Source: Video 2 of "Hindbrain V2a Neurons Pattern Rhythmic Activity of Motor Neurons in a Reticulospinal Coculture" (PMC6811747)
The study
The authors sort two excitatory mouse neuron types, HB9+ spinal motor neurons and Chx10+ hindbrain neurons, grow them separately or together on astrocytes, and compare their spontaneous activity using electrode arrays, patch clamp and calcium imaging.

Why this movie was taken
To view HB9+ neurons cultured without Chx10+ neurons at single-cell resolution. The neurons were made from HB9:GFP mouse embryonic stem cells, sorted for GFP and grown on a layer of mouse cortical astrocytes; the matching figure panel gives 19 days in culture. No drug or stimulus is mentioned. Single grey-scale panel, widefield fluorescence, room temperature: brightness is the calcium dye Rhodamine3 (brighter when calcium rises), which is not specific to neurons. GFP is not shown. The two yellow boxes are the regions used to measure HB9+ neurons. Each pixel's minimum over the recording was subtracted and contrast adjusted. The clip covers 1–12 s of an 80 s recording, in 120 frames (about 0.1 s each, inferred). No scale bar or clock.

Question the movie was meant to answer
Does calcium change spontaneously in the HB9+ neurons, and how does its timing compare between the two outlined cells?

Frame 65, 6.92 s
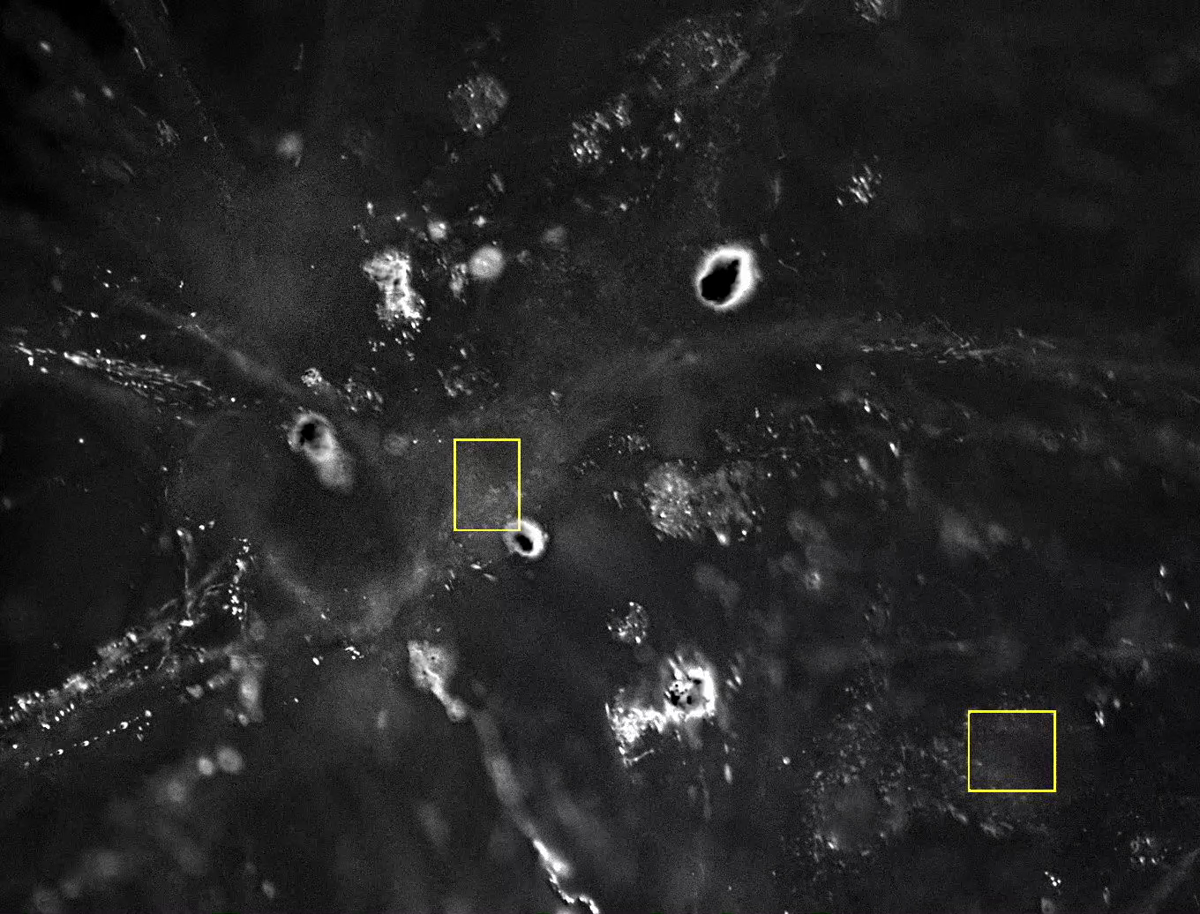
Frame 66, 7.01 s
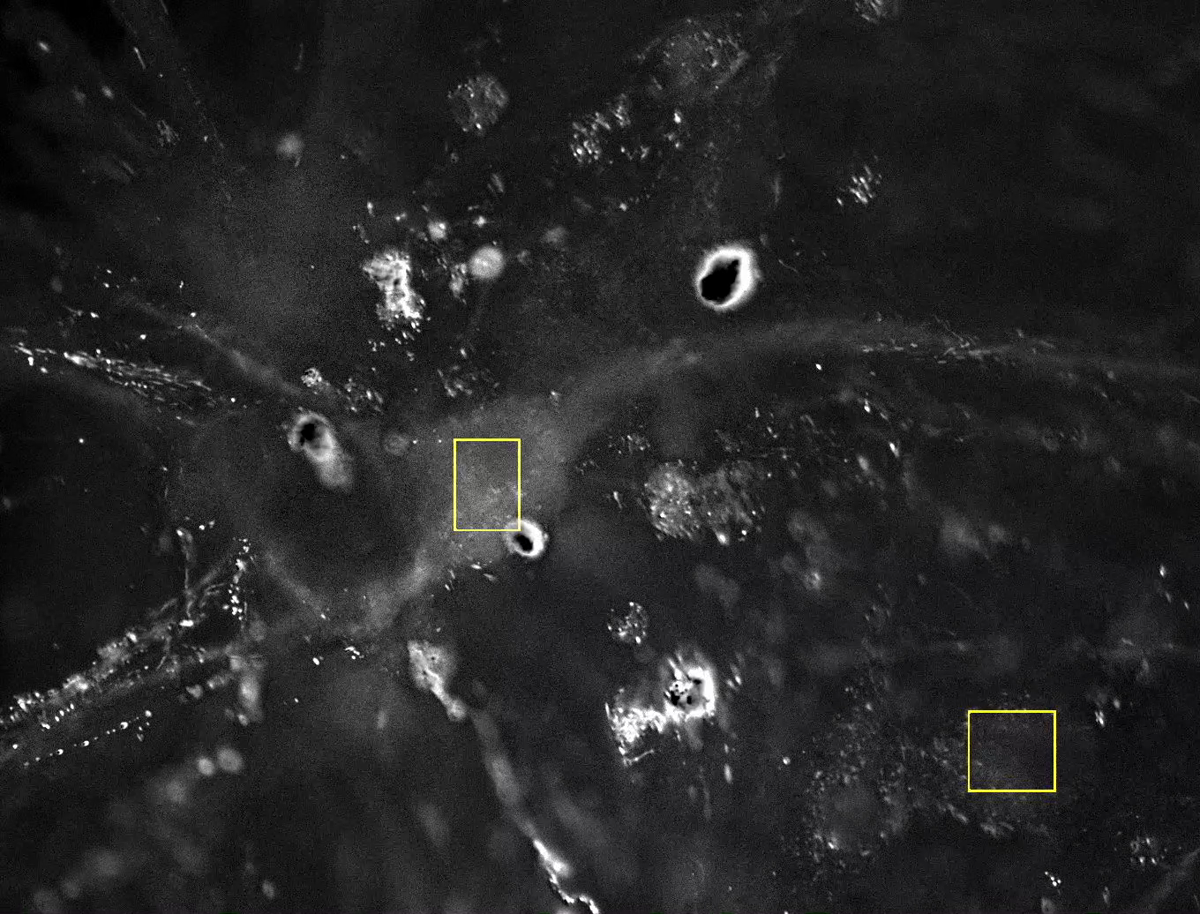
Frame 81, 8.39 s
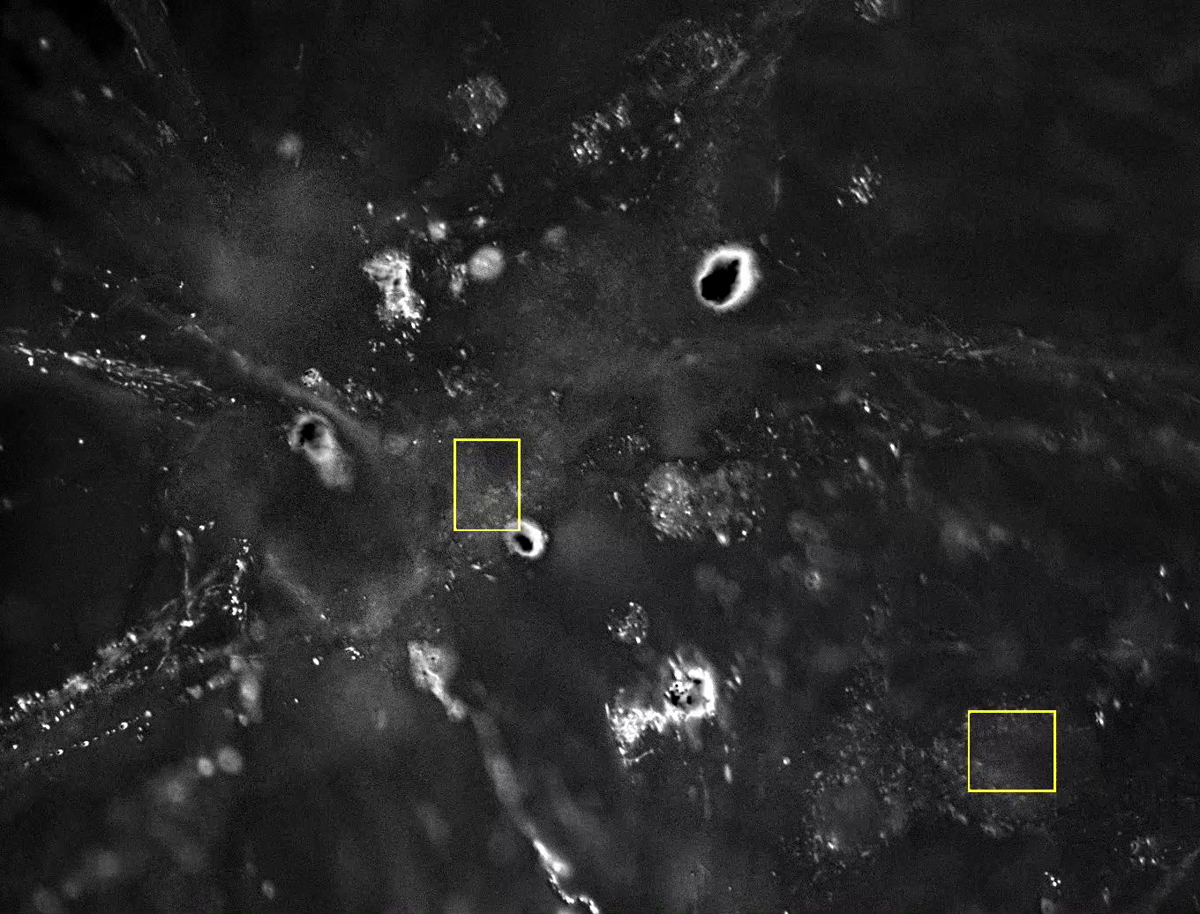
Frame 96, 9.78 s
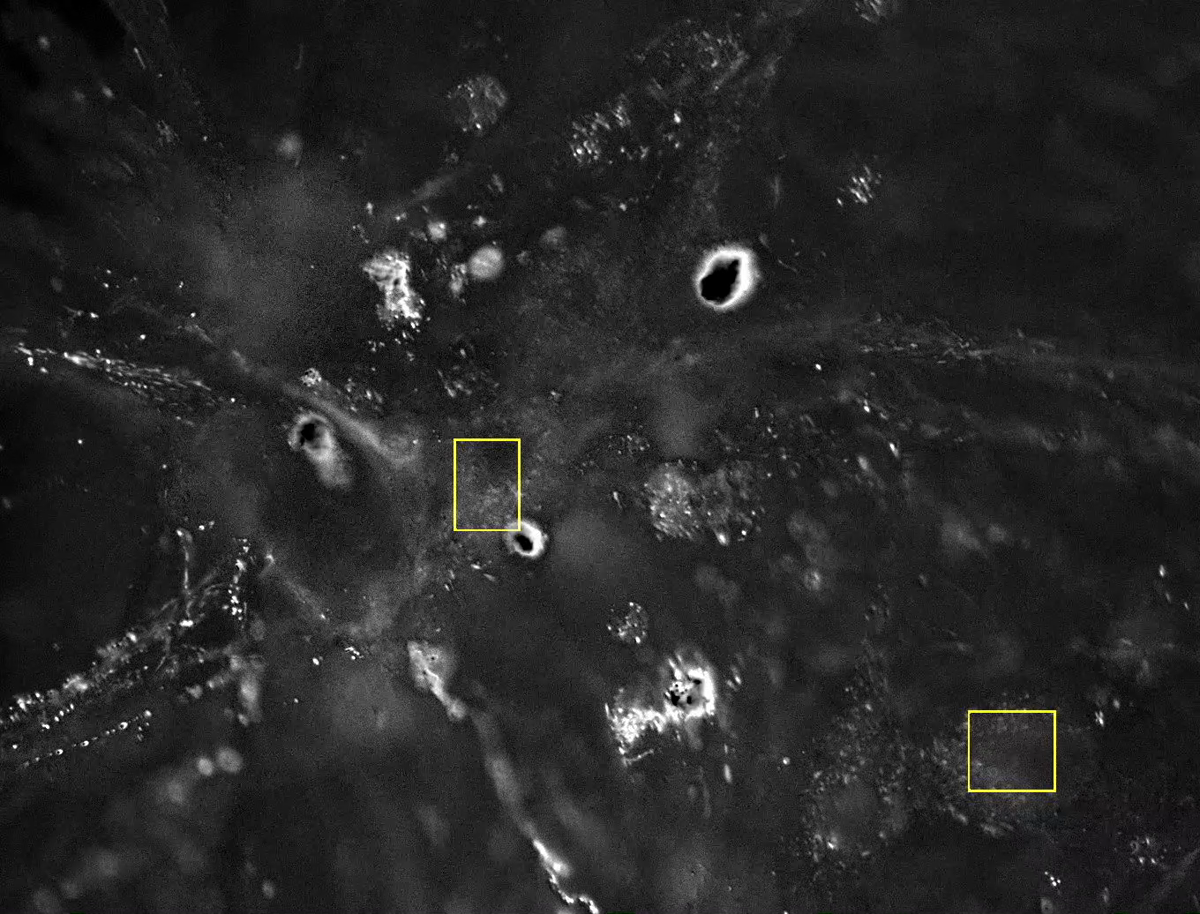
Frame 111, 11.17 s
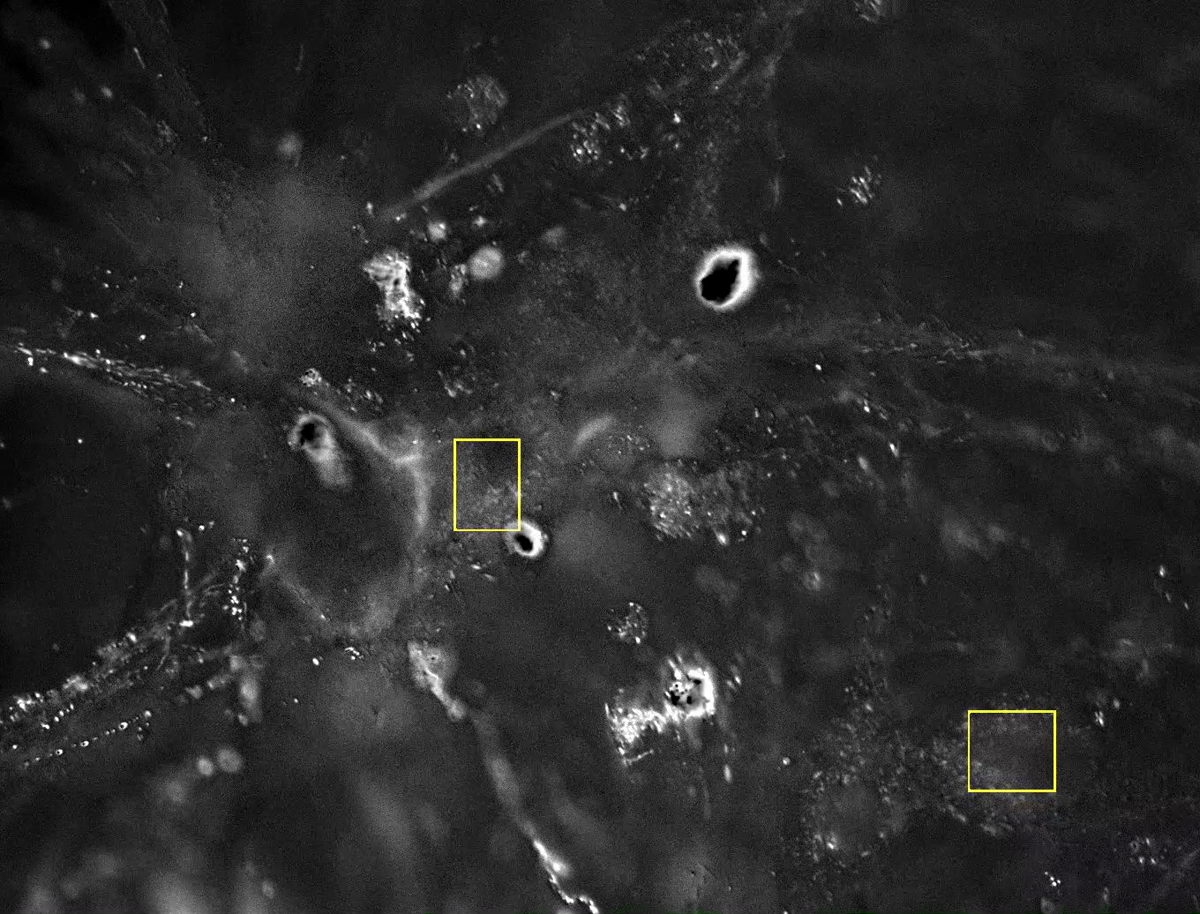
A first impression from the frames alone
The left neuron's only long silence coincides with a slow calcium wave in the process beside it. Seen: clear bursts come 0.5 to 1.5 s apart until 7.01 s, then none for 4.4 s. The adjacent process starts to rise at about 6.6 to 6.9 s, and its front advances through most of this pause. The neuron fires again at 11.45 s, once the front has largely stopped. The notes asked only whether the wave triggered that burst, not whether it accompanied suppression. Known: astrocytes with raised calcium can release ATP, which becomes adenosine and damps firing, and can also alter potassium and glutamate uptake. Inference: a glial signal may hold the neuron silent. Equally, dense bursting before the pause may have started the wave, or the overlap may be chance. The pause begins before the front reaches the soma, so suppression would need an earlier contact elsewhere or a diffusing signal.

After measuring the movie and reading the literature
Motor neurons' pauses overlap slow calcium rises nearby
A cultured mouse motor neuron stopped bursting for 4.4 seconds while a slow calcium wave crept along a process beside it, and similar overlaps appear in two other movies, but pauses just as long occur without a wave and nothing here shows that the wave causes the silence.

What could not be tested comes first: cause. There is no drug, patch or glial manipulation, the clip is 11 of 80 s, and the published trace appears not to come from this box. In this movie the claim rests on one neuron, one pause and one wave.

The overlap is real. The left motor neuron bursts up to 7.01 s with seven gaps of 0.3 to 1.5 s, then is silent until 11.45 s. Noise is far below burst size. A slow calcium front travels along the upper-left process during this time.

Three facts count against the wave imposing the silence. The front reaches the soma edge almost 3 s after the last burst. The neuron then fires a full-sized burst while rim calcium is still near maximum. And pauses occur without a wave: Video 3 (three in one cell, two in the other, at the same times), Video 5 at 48.3-56.9 s, and Video 6 roiA at 0-9.5 s.

Other facts count for it, and my first draft understated them. The field is quiet only at 7.3-9.3 s (0.07% of tiles stepping per frame); by 9.3-11.3 s it is back to 0.57% while the boxed neuron stays silent and misses the wide 10.98 s event. The overlap also recurs. In Video 5 the HB9+ neuron makes no spike from 65.8 to 77.8 s while cells wrapped round it brighten slowly. In Video 6 roiA is quiet at about 24-42 s beside a cell peaking near 32 s, while roiB goes on spiking. Video 3 shows a partial case. An automated test found fewer steps than expected beside slow rises in Video 5 (6 against 13.5) but not in the main movie (3 against 2); tiles are not independent.

These cultures fire irregularly. The paper calls HB9+ spikes randomly distributed and plots multi-second gaps, including about 15 s before the Video 5 pause sequence. With pauses and slow rises both common, overlaps are expected by chance, and preceding activity could produce both.

Nearest opened work shows that astrocyte ATP and adenosine damp ventral horn transmission and hippocampal firing, and that spontaneous astrocyte calcium can be unrelated to neuronal activity. New here is only the spontaneous pairing in ES-derived motor neurons. I judge coincidence or shared network state most likely (about 65%), common cause about 19%, and a glial hold about 15%. The process's identity is inferred, since no glial marker is shown.

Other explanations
1) Glial signal (ATP to adenosine, potassium, glutamate uptake) lowers the neuron's excitability: about 15%. For: recurrence in 3 fields and the missed event. Against: starts before contact, normal bursts while the wave is high, wave-free pauses equally long. A signal from the distal process at 6.3-7 s is not excluded. Mechanism wholly untested.
2) Preceding dense activity started both wave and quiet: about 19%. For: distal rise begins around the 6.27 and 7.01 s events; Video 5 rise follows the 60.9 s burst and 65.8 s spike. Against: the larger 1.5 s and 47.3 s bursts were not followed by a visible adjacent wave.
3) Detection artefact (drift, saturation, compression): about 1%. The same detector sees 27-29 unit steps on the same baseline.

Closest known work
Nearest opened: PMC4045157 (passages): calcium-dependent astrocyte ATP/adenosine reduces EPSCs in mouse ventral horn; same proposed mechanism, but evoked, slice, synaptic currents, no spontaneous pause. Left as new here: only the spontaneous overlap in ES-derived HB9+ neurons, without proof of cause. PMC7057799 (passages): astrocyte activation modulates spinal locomotor rhythm by adenosine; network scale. PMC5290168 (passages): light-stimulated astrocytes lower hippocampal pyramidal firing through A1 receptors. PMC3198395 (passages): spontaneous astrocyte calcium uncorrelated with neuronal activity; precedent for coincidence. PMC6811747 (source, opened). PMC6171060, PMC4529192: search listing only. PMC7198714: only the abstract passage returned.

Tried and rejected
First-draft claim of a field-wide lull: cut back after excluding the neuron's own tiles. First-draft statement that the overlap does not repeat: wrong, Video 5 and Video 6 show it. Fig 3E as this neuron's record: rejected. Distance analysis as proof of local suppression: rejected, near tiles share one neuron. Exponential gap test: too few clustered events. Event threshold in Video 6 roiA misses its small spikes (0 events in every quiet window), so wave and non-wave rates there cannot be compared by count. Distant corner wave during dense bursting: too far away to refute.

